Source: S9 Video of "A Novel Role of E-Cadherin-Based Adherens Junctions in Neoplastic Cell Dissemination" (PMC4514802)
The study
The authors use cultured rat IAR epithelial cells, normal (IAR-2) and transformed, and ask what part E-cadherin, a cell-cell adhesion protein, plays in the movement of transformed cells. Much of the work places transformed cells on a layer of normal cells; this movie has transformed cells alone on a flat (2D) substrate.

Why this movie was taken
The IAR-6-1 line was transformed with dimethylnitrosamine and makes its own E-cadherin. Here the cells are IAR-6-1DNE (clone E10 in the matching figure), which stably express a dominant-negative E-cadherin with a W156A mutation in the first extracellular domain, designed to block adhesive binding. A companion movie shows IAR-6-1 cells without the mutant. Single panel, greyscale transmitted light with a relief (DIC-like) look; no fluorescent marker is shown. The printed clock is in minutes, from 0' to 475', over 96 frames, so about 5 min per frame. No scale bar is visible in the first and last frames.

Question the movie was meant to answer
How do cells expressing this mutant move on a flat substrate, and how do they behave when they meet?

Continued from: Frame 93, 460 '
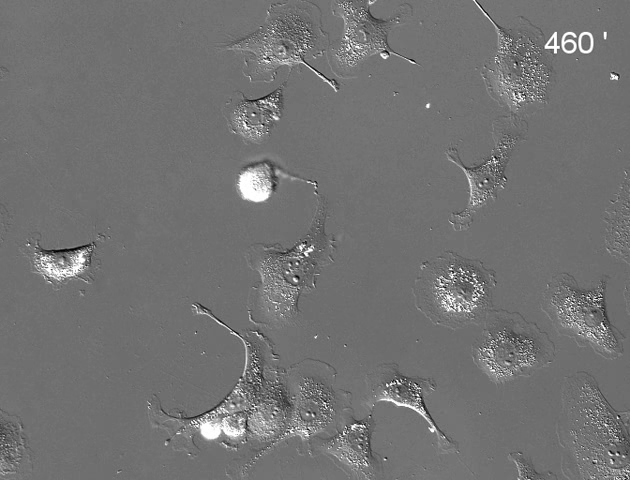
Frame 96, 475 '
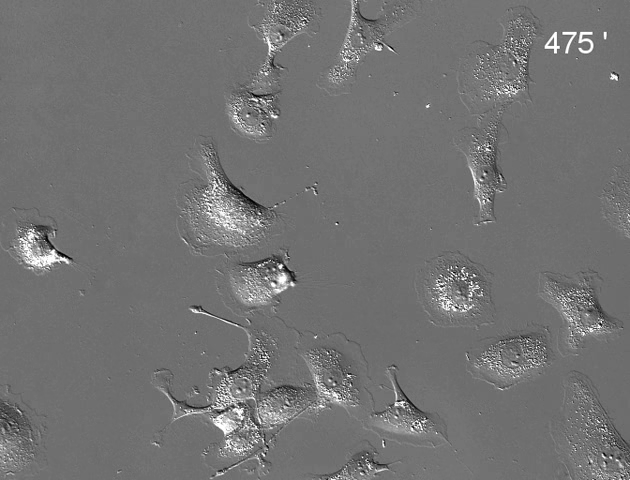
The central cell recovers as one cell, so no completed division occurred. By 465 min the sphere throws out a circular lamella, and by 475 min a taut rear makes it a fan. Failed cytokinesis fits best and would leave two nuclei, but the thick body hides them. Its thin process stays anchored after the neighbour withdraws its arm by 465 min, so it was a retraction fibre held by substrate.

The lower-left daughters resume adhesion unequally: the inner one flattens by 470 min, the outer by 475 min. The elongated cell's taut arc beside them breaks into small protrusions, probably as tension relaxes. The bottom sisters separate fully by 465 min, the outer then turning its tail into a front.

The top cell, whose contact of about 75 minutes with the small oval cell thins out around 460 min, sends a new lamella back to it by 465 to 470 min, as the lower right-hand pair part. The cells thus remain motile and easily separated, with a few packed groups, but attributing this to the mutant needs the companion movie.

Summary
These cells crawl singly. Presumably, actin polymerisation spreads the lamella while myosin contraction draws other margins into taut, concave edges. Where one edge stays taut, the cell becomes a fan and travels, as the crescent cell does from 120 to 150 min. More often the taut edge swings around the body, the front is replaced and net travel is small, as in the central cell until about 300 min. Cells touch often and usually part within minutes to tens of minutes. Some leave no bridge; others draw out fine strands or a thread that fails within about 10 min (right-hand pair at 60 to 65, 100 and 170 to 175 min; upper right at 400 to 410 min). The longest well-followed contacts last about 75 to 90 min: the bottom group, which changes partners (about 30 to 100, then 85 to 170 min and again to 240 min), the lower-left and broad cells (about 140 to 230 min), the left-hand cells (215 to 295 min) and the top and oval cells (about 380 to 455 min). All give way, though packed groups still form. Three cells divide, cleaving at about 175, 390 to 395 and 440 min. The first two sister pairs separate by about 260 and 465 min. The central cell rounds at 375 to 380 min, is deeply cleft at 430 to 435 min, yet is a single fan at 475 min.

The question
The movie answers partly. It shows that mutant-expressing cells migrate individually, with unstable polarity, and make contacts that usually do not last. The right-hand pair meet and part repeatedly (apart by 70, 105, 205, 235 and 295 min); the left-hand cells (290 to 295 min) and the bottom group (305 to 315 min) also separate. Some cells redirect after meeting, resembling contact inhibition of locomotion (160 to 195 and 345 to 370 min), but others stay apposed, slide past each other or pack together (125, 270 and 475 min). This fits weak E-cadherin adhesion, but junctions are not labelled and these cells also turn without contact. In the companion movie, IAR-6-1 cells without the mutant also let go of one another, but many stay linked by long stretched processes: one cell stays linked to its neighbours from about 300 to 450 min as they move apart, and several form a connected chain. Here threads are short-lived except between sisters. Unstable contacts are therefore not due to the mutant alone, since parental IAR-6-1 contacts are already known to break often (PMC2779654); what the mutant probably removes is the ability to hold on under tension. That rests on one field of each, and speeds and contact lifetimes across many cells were not compared.

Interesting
1. Motility differs greatly between neighbours. The granular upper cell of the right-hand pair stays nearly disc-shaped and in place for 475 min, and the small oval cell hardly moves, while cells with taut edges travel or turn. Asymmetric contraction may be what breaks symmetry. I am sure of the difference, moderately of the cause. Tracking cells with a myosin II reporter, then locally activating RhoA, would test it.

2. Rounding can reverse without completed division: the left-hand cell at 15 to 45 min, a cell entering from the right at 305 to 325 min and the central cell at 375 to 475 min. The first two look like contractile collapse. The central cell stays round for about 40 min, is deeply cleft, then merges again, which fits failed cytokinesis and would leave a binucleate cell. I am confident in the recovery, moderately of failed cytokinesis. Chromatin and membrane reporters would count nuclei and show furrow regression.

3. A thread joins the first sisters until 255 to 260 min, and one then swings its front. It may be a cytokinetic bridge acting as a tether; in fibroblasts, traction by the migrating daughters can itself rupture the bridge (PMC5823655). I am moderately sure of the bridge and unsure of the tether. A midbody marker and laser cutting would test both.

